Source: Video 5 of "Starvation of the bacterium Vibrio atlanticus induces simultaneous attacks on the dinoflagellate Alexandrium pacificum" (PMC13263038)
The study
The authors co-culture the marine bacterium Vibrio atlanticus LGP32 with the bloom-forming, flagellated, unicellular alga Alexandrium pacificum ACT03 (isolated from the Thau Lagoon, France). They test how the age and nutrient state of the bacterial culture, and what it secretes, affect the algae.

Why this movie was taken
It looks at the direct effect on A. pacificum of supernatant from V. atlanticus grown for 126 h in Zobell medium (an old, starved culture). The caption says supernatant; the main text cites the movie when describing the 126 h culture, so whether bacteria are also present is not certain. It is a single greyscale panel filmed on a confocal microscope, apparently in transmitted light, with no fluorescent marker visible. The large round dark bodies are the algal cells (the paper gives Alexandrium as 25-40 µm). A red arrow in the first frame is an added annotation, not part of the sample; its target is not labelled. There is no printed clock or scale bar, and the frame interval and time since exposure are not given. Many frames are duplicates.

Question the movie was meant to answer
What, if anything, happens to the form and integrity of the algal cells under this exposure?

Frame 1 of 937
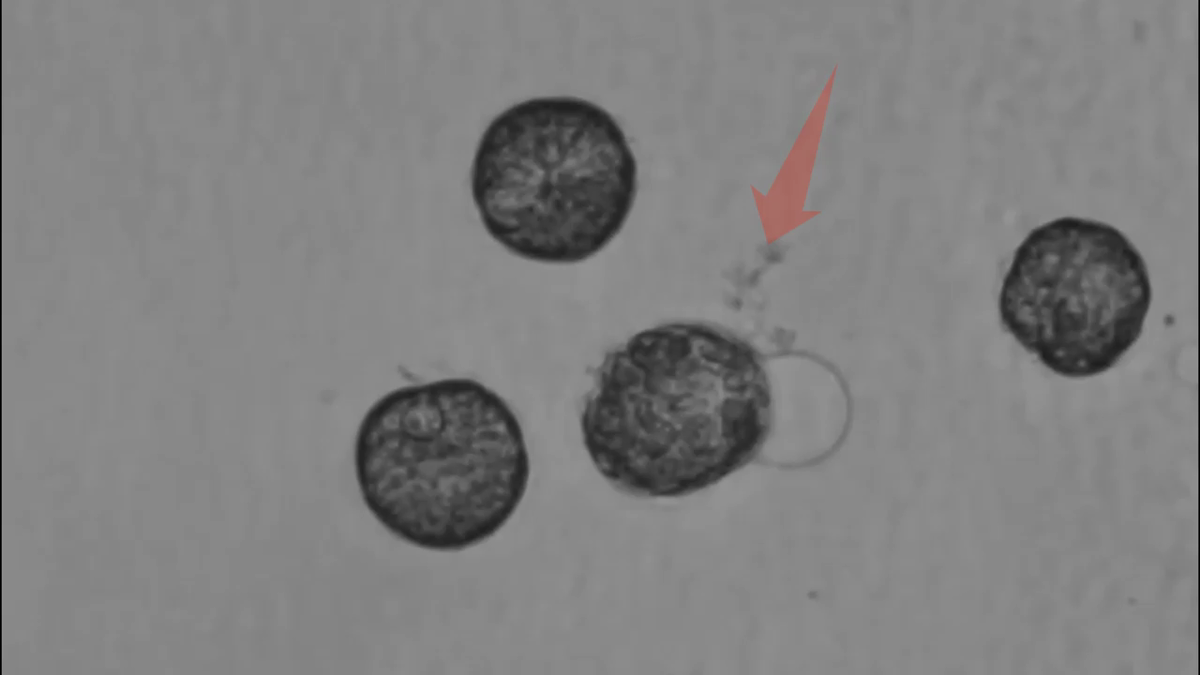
Alexandrium pacificum is an armoured, photosynthetic dinoflagellate. In this genus, cellulose plates lie in flattened vesicles beneath the outer membrane, two flagella drive swimming, and pigmented chloroplasts fill much of the cytoplasm, which explains why the cells absorb so much transmitted light. The membranes hold in the cytoplasm and control ion and water balance, while the plates give mechanical support. The experiment asks whether products of a starved Vibrio culture, possibly enzymes or other membrane-active compounds, break down this envelope.

The four cells are already in different states. Three keep compact, dense contents within a continuous margin; in one, the pigmented material radiates from the centre, as chloroplasts often do in this genus. The cell nearest the arrow is damaged: its contents are clumped with paler gaps, its edge is ragged, and a clear, thin-walled bleb bulges from one side. The bleb is probably membrane that has lifted off the cortex or escaped through a gap in the theca, inflated by fluid and carrying almost no organelles. Its smooth outline suggests that this membrane still holds.

Small particles lie beside this cell, near the arrow tip; they could be bacterial clumps or expelled cell material. One frame cannot show whether the supernatant caused the damage, since handling or osmotic stress can also produce blebs.

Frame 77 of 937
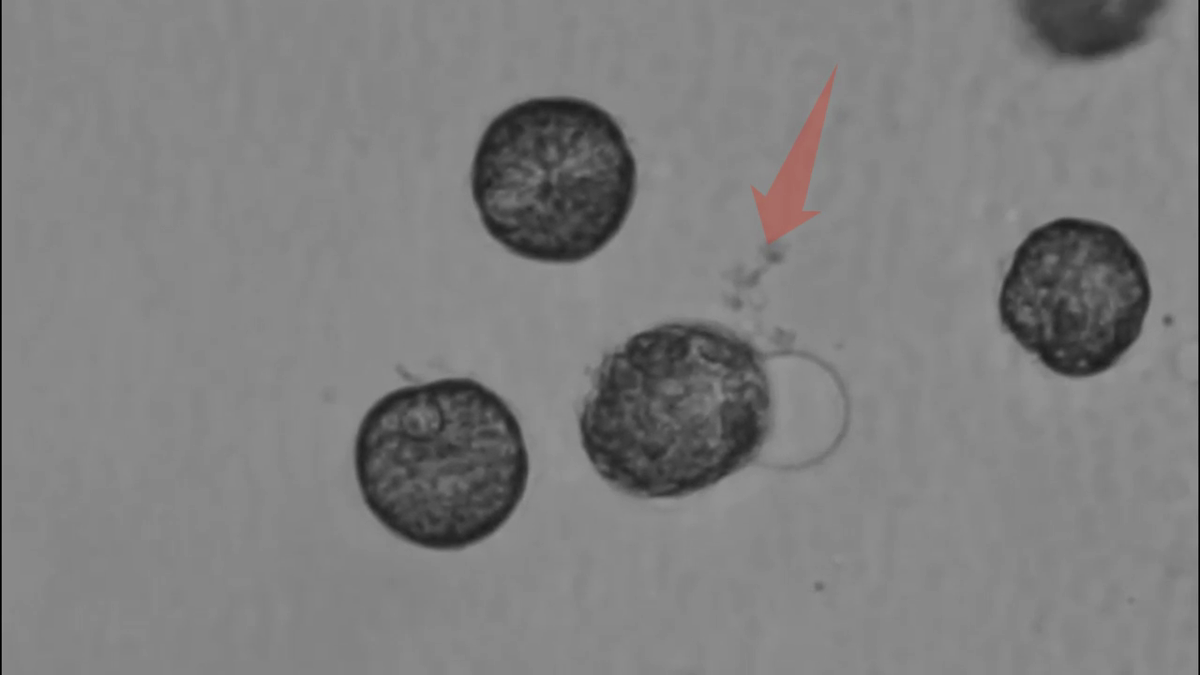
The damaged cell holds a near-steady state over this interval. Its clear bleb keeps almost the same size and smooth outline, so the bleb membrane has neither burst nor visibly inflated further. Fluid entry is therefore probably slow, or pressure across the membrane has largely evened out. The cell's clumped contents shift slightly and its margin away from the bleb looks a little more frayed, perhaps as the cortex loosens, but the change is too small to call progressive lysis. The three neighbours keep their form and stay in place.

A fifth cell appears abruptly at the edge of the field, blurred because it lies outside the focal plane or is moving. Since the resting cells stay put and loose specks barely shift, it probably swam in, which would mean its flagella still work and the exposure has not immobilised every alga. The particles beside the damaged cell hold their arrangement, so they are probably stuck to the surface or bound in mucus, not swimming freely.

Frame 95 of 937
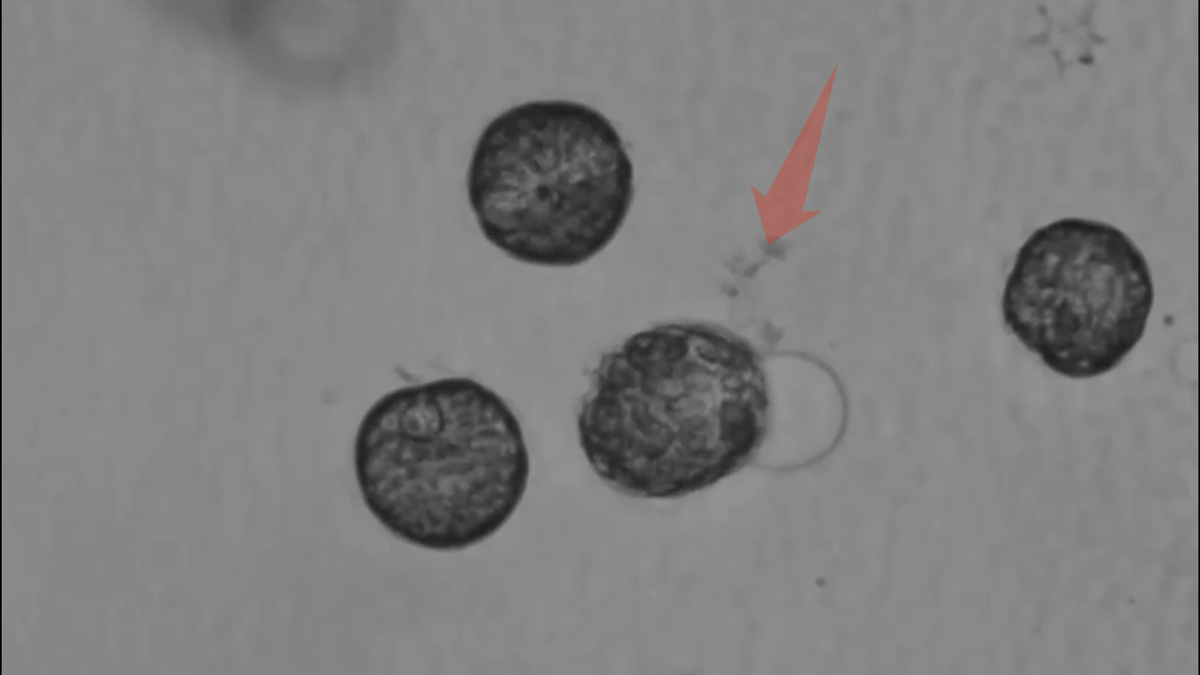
The fifth alga is actively swimming, which confirms the earlier guess and shows that at least this cell still has working flagella under the exposure. It enters, lingers between the damaged cell and its far neighbour, then turns, skims the edge of the damaged cell, crosses directly over or under the cell with radiating chloroplasts and heads out of the field. Drift would not carry one cell along such a bent path. In dinoflagellates the transverse flagellum drives spin and the longitudinal one thrust and steering; the streaked contents during the pause could reflect this spin. Its overlap with resting cells and its changing focus show that it also moves in depth. One pass cannot tell whether the turn was a response to the damaged cell or ordinary swimming.

The pass leaves the cell with radiating chloroplasts displaced by about 3% of its diameter with a slightly altered pattern, and the far neighbour by less, so flow or light contact probably nudged them. The swimmer's margin looks continuous, with no bleb, during its sharpest moment. The damaged cell's bleb keeps its size and outline, and the nearby particles largely hold their arrangement, further evidence that they are attached or embedded. A similar branched cluster moves in at the field edge as the swimmer enters and then stays there, so such clumps are not confined to the damaged cell. Susceptibility, or the timing of injury, therefore differs between cells.

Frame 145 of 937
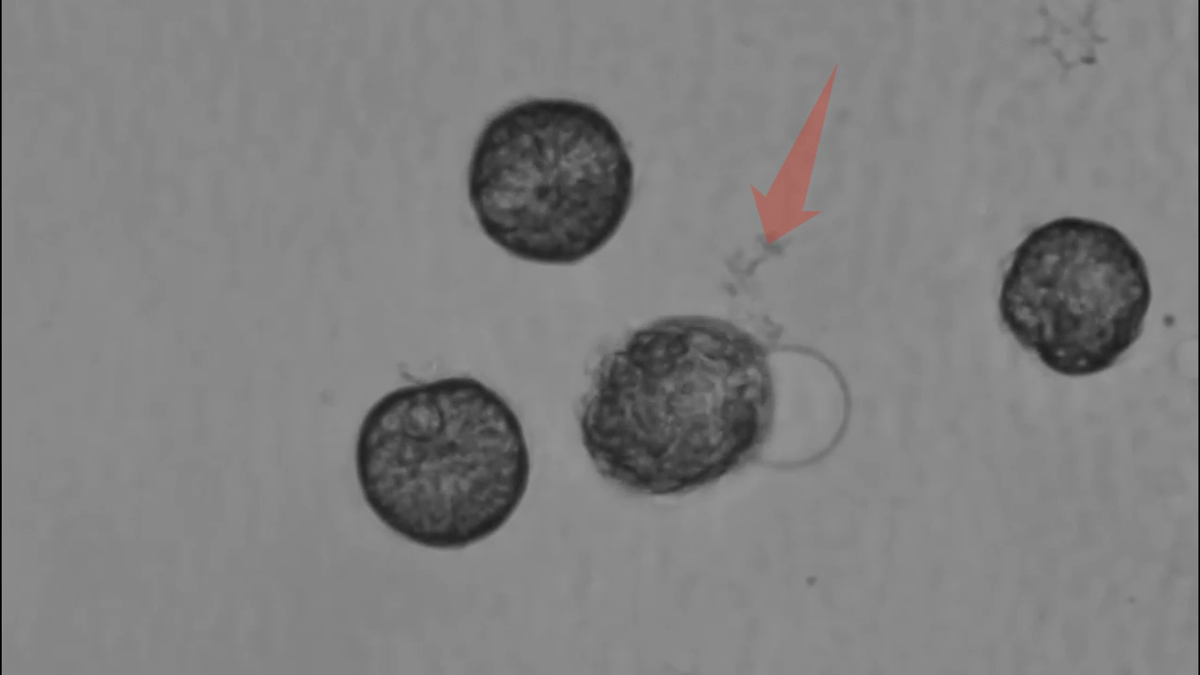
The damaged alga is beginning to swell and to lift its envelope: along its upper side and the flank next to the bleb, a smooth, translucent rim widens between the pigmented contents and the outer margin. The rim is faint at first, then grows gradually and is clearest at the end, while the cell body bulges slightly into the base of the bleb. Fluid is probably collecting beneath a lifting membrane or plate layer, so that the envelope separates from the chloroplast-rich cytoplasm. The whole cell is also taking up volume, since its outline now encloses about 4% more area than at the start, half of that gained here, while its neighbours stay within 1%. The internal clumps also lose definition, but a small focus shift at the end, hinted at by altered texture in the neighbours, may contribute to this and to the apparent rim.

The bleb keeps its unbroken outline and has grown only a few percent in radius, and no contents spill out, so this is not yet open lysis. The three neighbours keep compact contents and continuous margins. The swimmer has left the field, and the particles by the arrow remain in place.

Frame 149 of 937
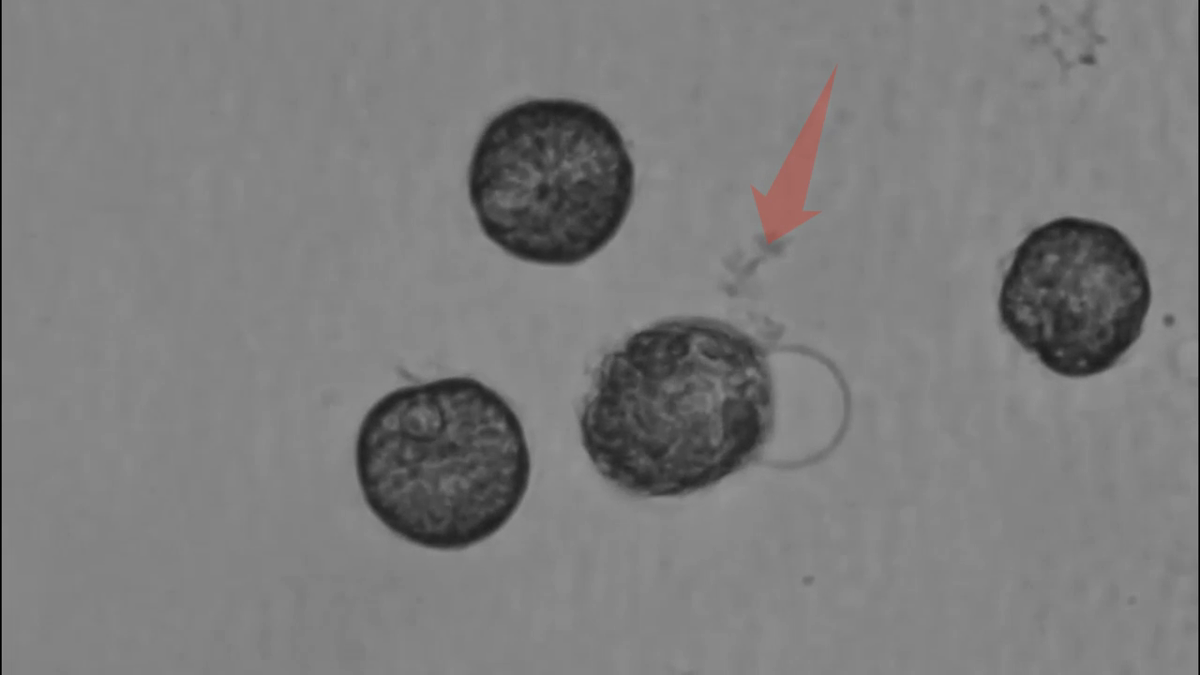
The damaged alga holds the state it had just reached, with no new step in its breakdown over these few frames. The translucent rim persists along its upper side, and the bleb keeps its size and unbroken outline. Whatever separates the envelope from the chloroplast-rich contents is therefore either slow on this scale or pausing. No pigmented material enters the bleb or spills into the medium, so the boundary between cytoplasm and bleb still holds back the organelles.

The dark clumps near the upper margin and beside the bleb look slightly crisper while staying in place. The loss of definition noted earlier was therefore probably at least partly a focus effect, rather than dissolving contents, although small local rearrangements remain possible.

The three neighbours keep their compact contents and continuous margins, so visible injury is still confined to one of the four resting cells.

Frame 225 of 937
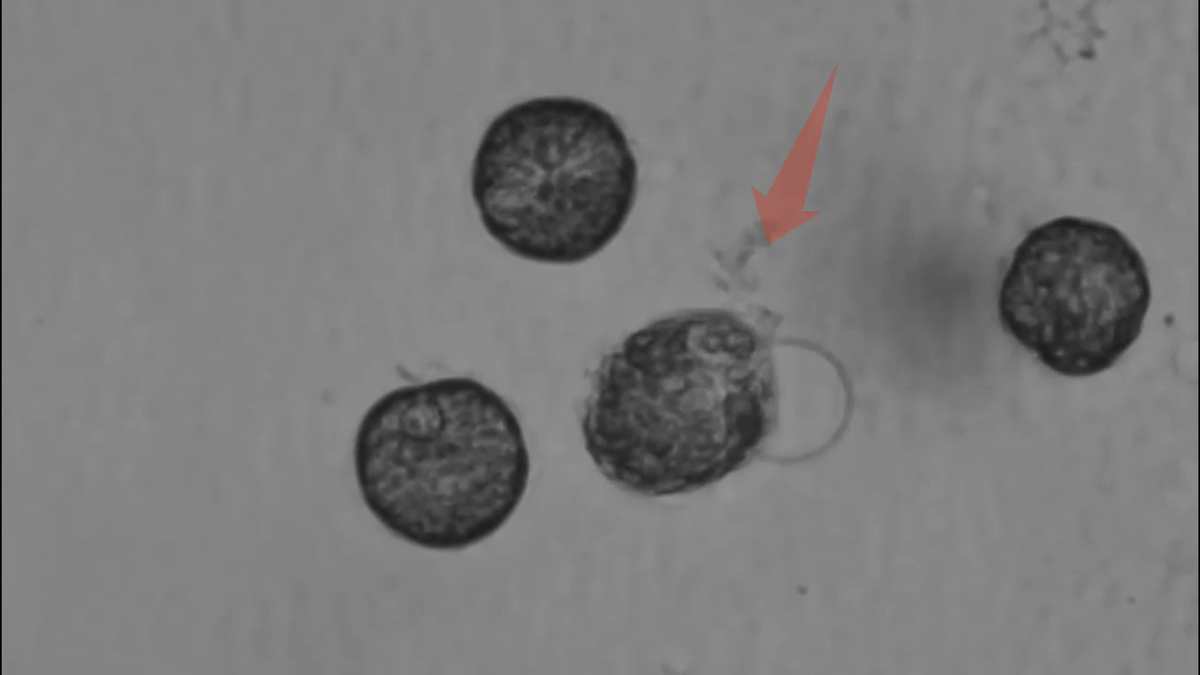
The damaged alga gives way internally at its upper end, beside the base of the bleb, in one sudden step. For most of the interval it only swells slowly, by about another 1% in area, and the curved pale pocket beneath the lifted envelope keeps its form. Near the end, between two neighbouring moments, the pigmented material over this pocket parts, a small rounded cluster of granules appears inside it, and the margin above bulges. A slow rise followed by a jump fits pressure building until the weakened cortex yields locally, letting loosened chloroplasts and cytoplasm shift into the space under the envelope. A small vacuole bursting or a slight rotation could look similar, but the compact neighbours barely change, so focus alone is an unlikely cause.

The bleb keeps its size, smooth outline and clear interior, moving only slightly with the cell. The boundary at its base therefore still retains the organelles, and this remains internal disorganisation without visible spillage. The nearby particles shift slightly but stay clustered, consistent with loose binding.

A broad, blurred shadow reaches the far neighbour just before this step, probably another alga swimming well out of focus. It makes no visible contact with the damaged cell, though flow from it cannot be excluded.

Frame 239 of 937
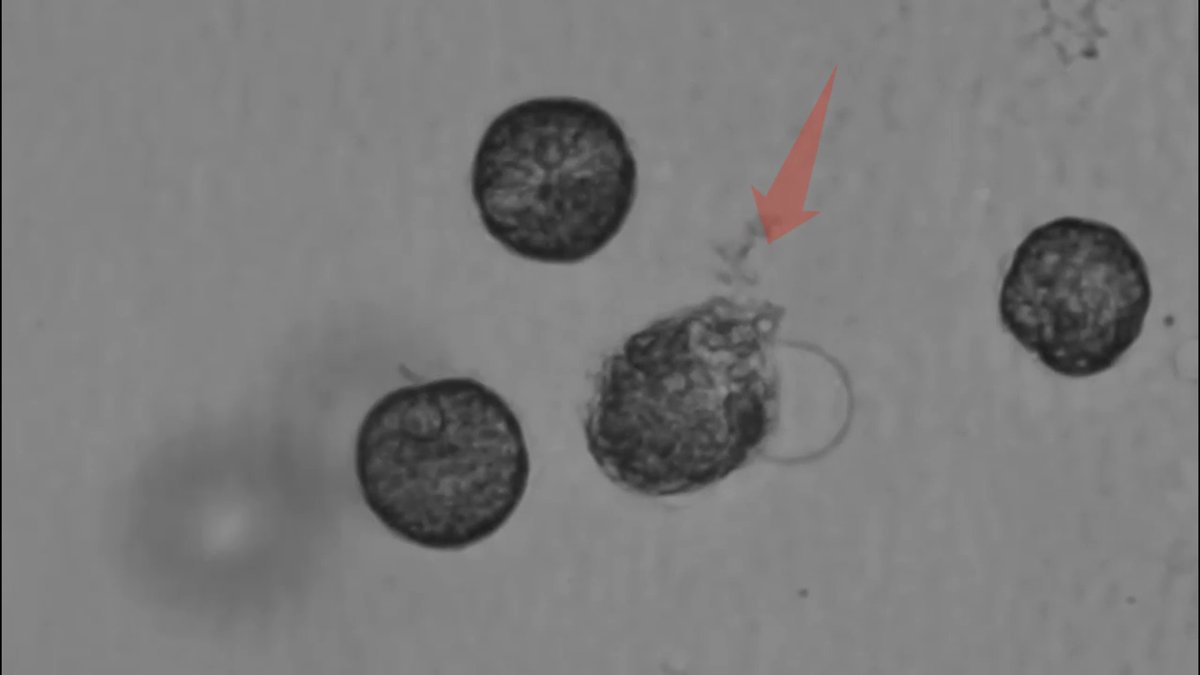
The damaged alga's envelope is giving way at its upper corner, beside the base of the bleb. The granule cluster that sat in the paler pocket pushes outward and spreads. A small clear vesicle appears among the granules and enlarges, and the smooth margin over them becomes a ragged, protruding corner that reaches the nearest particle. Internal pressure is probably driving organelles through a local gap in the weakened cortex, perhaps between separated plates. A thin membrane could still cover them, since no material drifts free.

The bleb stays clear, smooth and the same size, so the contents are moving beside it rather than into it. The bleb may therefore be sealed off from this weak spot. The particles keep their arrangement, and the three neighbours stay intact, so the breakdown is confined to one cell.

The blurred shadow follows a long, curving path across the field while the loose particles stay put, supporting its identification as a swimming alga out of focus.

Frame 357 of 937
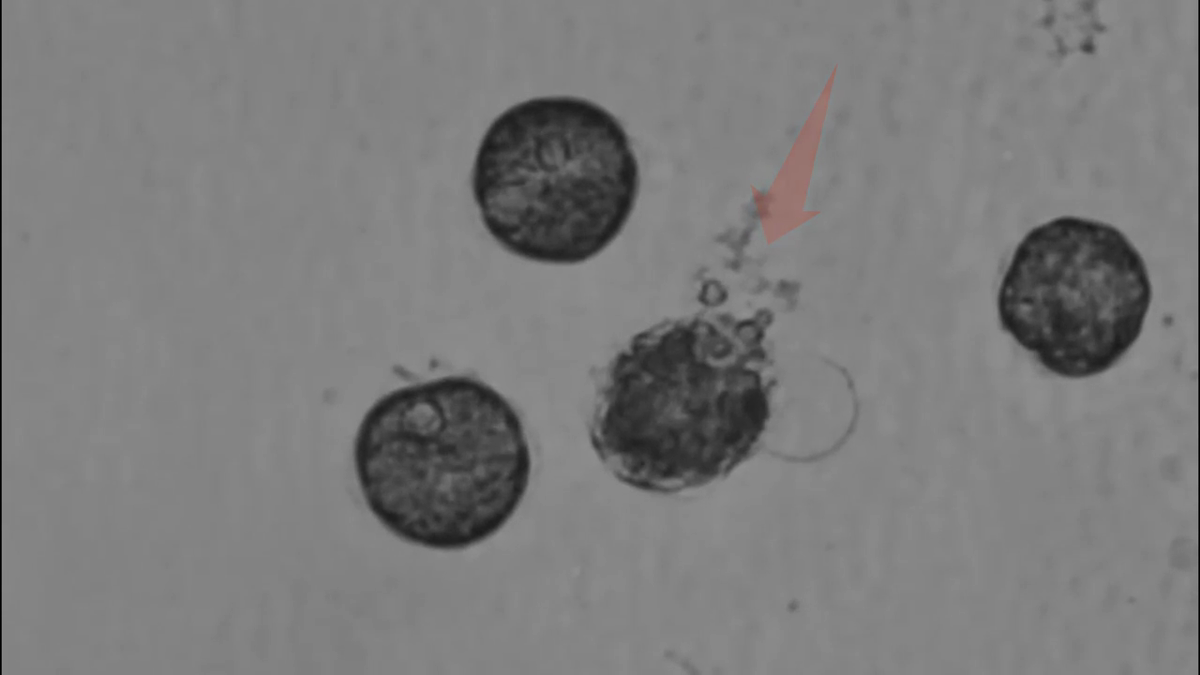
The damaged alga is now losing its contents to the medium, so the weak corner has become an open breach. Rounded, clear-centred vesicles bulge from it first, and a pale one extends toward the particles until a small ring-like vesicle lies just clear of the cell, while more vesicles crowd the opening. The granular clump now standing off from the breach is not expelled content: it has sat at the bleb's base since the start, is pushed outward by the emerging vesicles and then separates from them. Most of the outward movement comes early, and the ejected vesicles then linger nearby, perhaps held in mucus. Membrane fragments that reseal around cytoplasm or organelles would produce such vesicles, though they could also be intact vacuoles.

The dark cell body loses about an eighth of its area and leaves loose, translucent layers along its lower flank, as expected if the protoplast loses volume inside a detaching envelope. The bleb stays clear but changes shape: more of it stands free as the body draws back, and its radius falls by about 5%, so its volume probably changes little. Its outline also fades by about a fifth, mostly before a late focus shift and while the neighbours' edges stay sharp. Its contents may be becoming more like the medium, by leakage or by exchange with the breached cell, although pigmented contents still escape beside it.

The three neighbours keep intact margins. The blurred swimmer has gone.

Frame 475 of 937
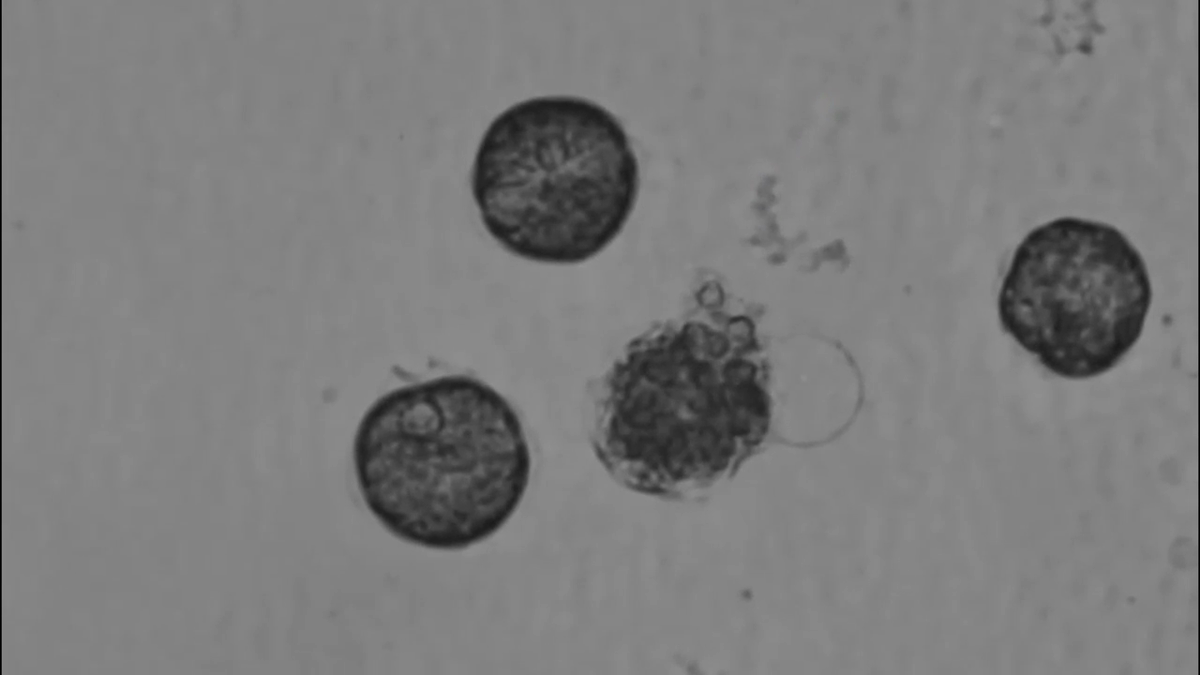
The breached alga has passed from rapid expulsion to slower disintegration. Its pigmented interior breaks up gradually into coarse, rounded clumps separated by paler gaps, while the loose translucent layers along its lower side widen as the dense contents draw back from them. Probably the cytoplasm that held the chloroplasts in place is losing its organisation, and the envelope is peeling away from what remains. The neighbours' texture changes much less, so focus alone is unlikely to explain this.

The vesicles stay crowded at the breach and the ring-like one remains just outside, so they are probably tethered by membrane or mucus; no new large discharge follows. The particle clusters, by contrast, drift roughly together away from the cell. They are therefore loosely bound to one another and not firmly fixed to the surface, as I had suggested.

The bleb shifts slightly but stays round, clear and similar in size, so its membrane outlasts the cortex beside it. The three neighbours remain intact.

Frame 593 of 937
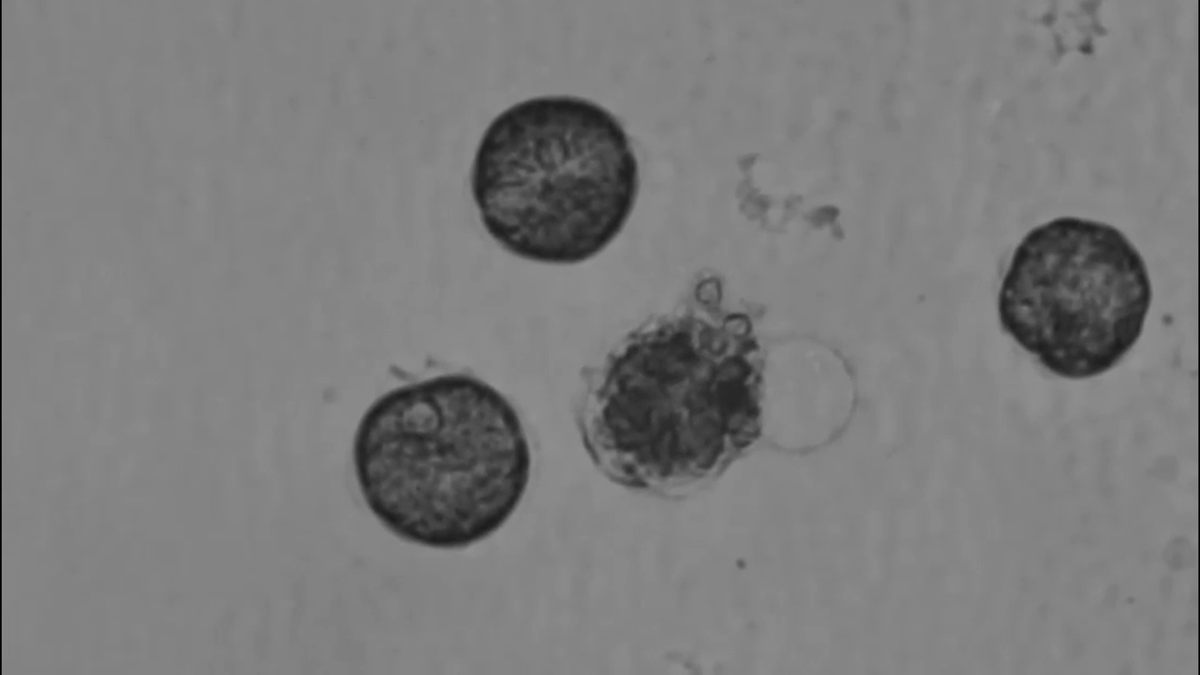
The breached alga keeps disintegrating slowly, with no new burst. Its pigmented remains draw into darker, more separate clumps, and the paler gaps near the breach and along the bleb side open further. On the side facing the nearest neighbour, and below, the translucent layers stand farther from these remains as thin, loose sheets. The protoplast is probably still losing fluid and cohesion while the envelope peels away, with the theca or its membranes now an ill-fitting shell. A slight focus change late on may exaggerate the contrast.

The ring-like vesicle and another at the breach persist, whereas the vesicles behind them look paler and less distinct, perhaps from leakage or collapse. The bleb stays round and attached but is not static: its radius grows by about 4%, its outline loses about a quarter of its contrast while the neighbours' edges keep theirs, and a few fine granules become visible on or inside it. Its membrane is probably taking in fluid, and its contents may be diluting, so it cannot be assumed to be sealed.

The particle chain bends into an arc without breaking apart, which supports a flexible, mucus-like link. The three neighbours remain intact and in place.

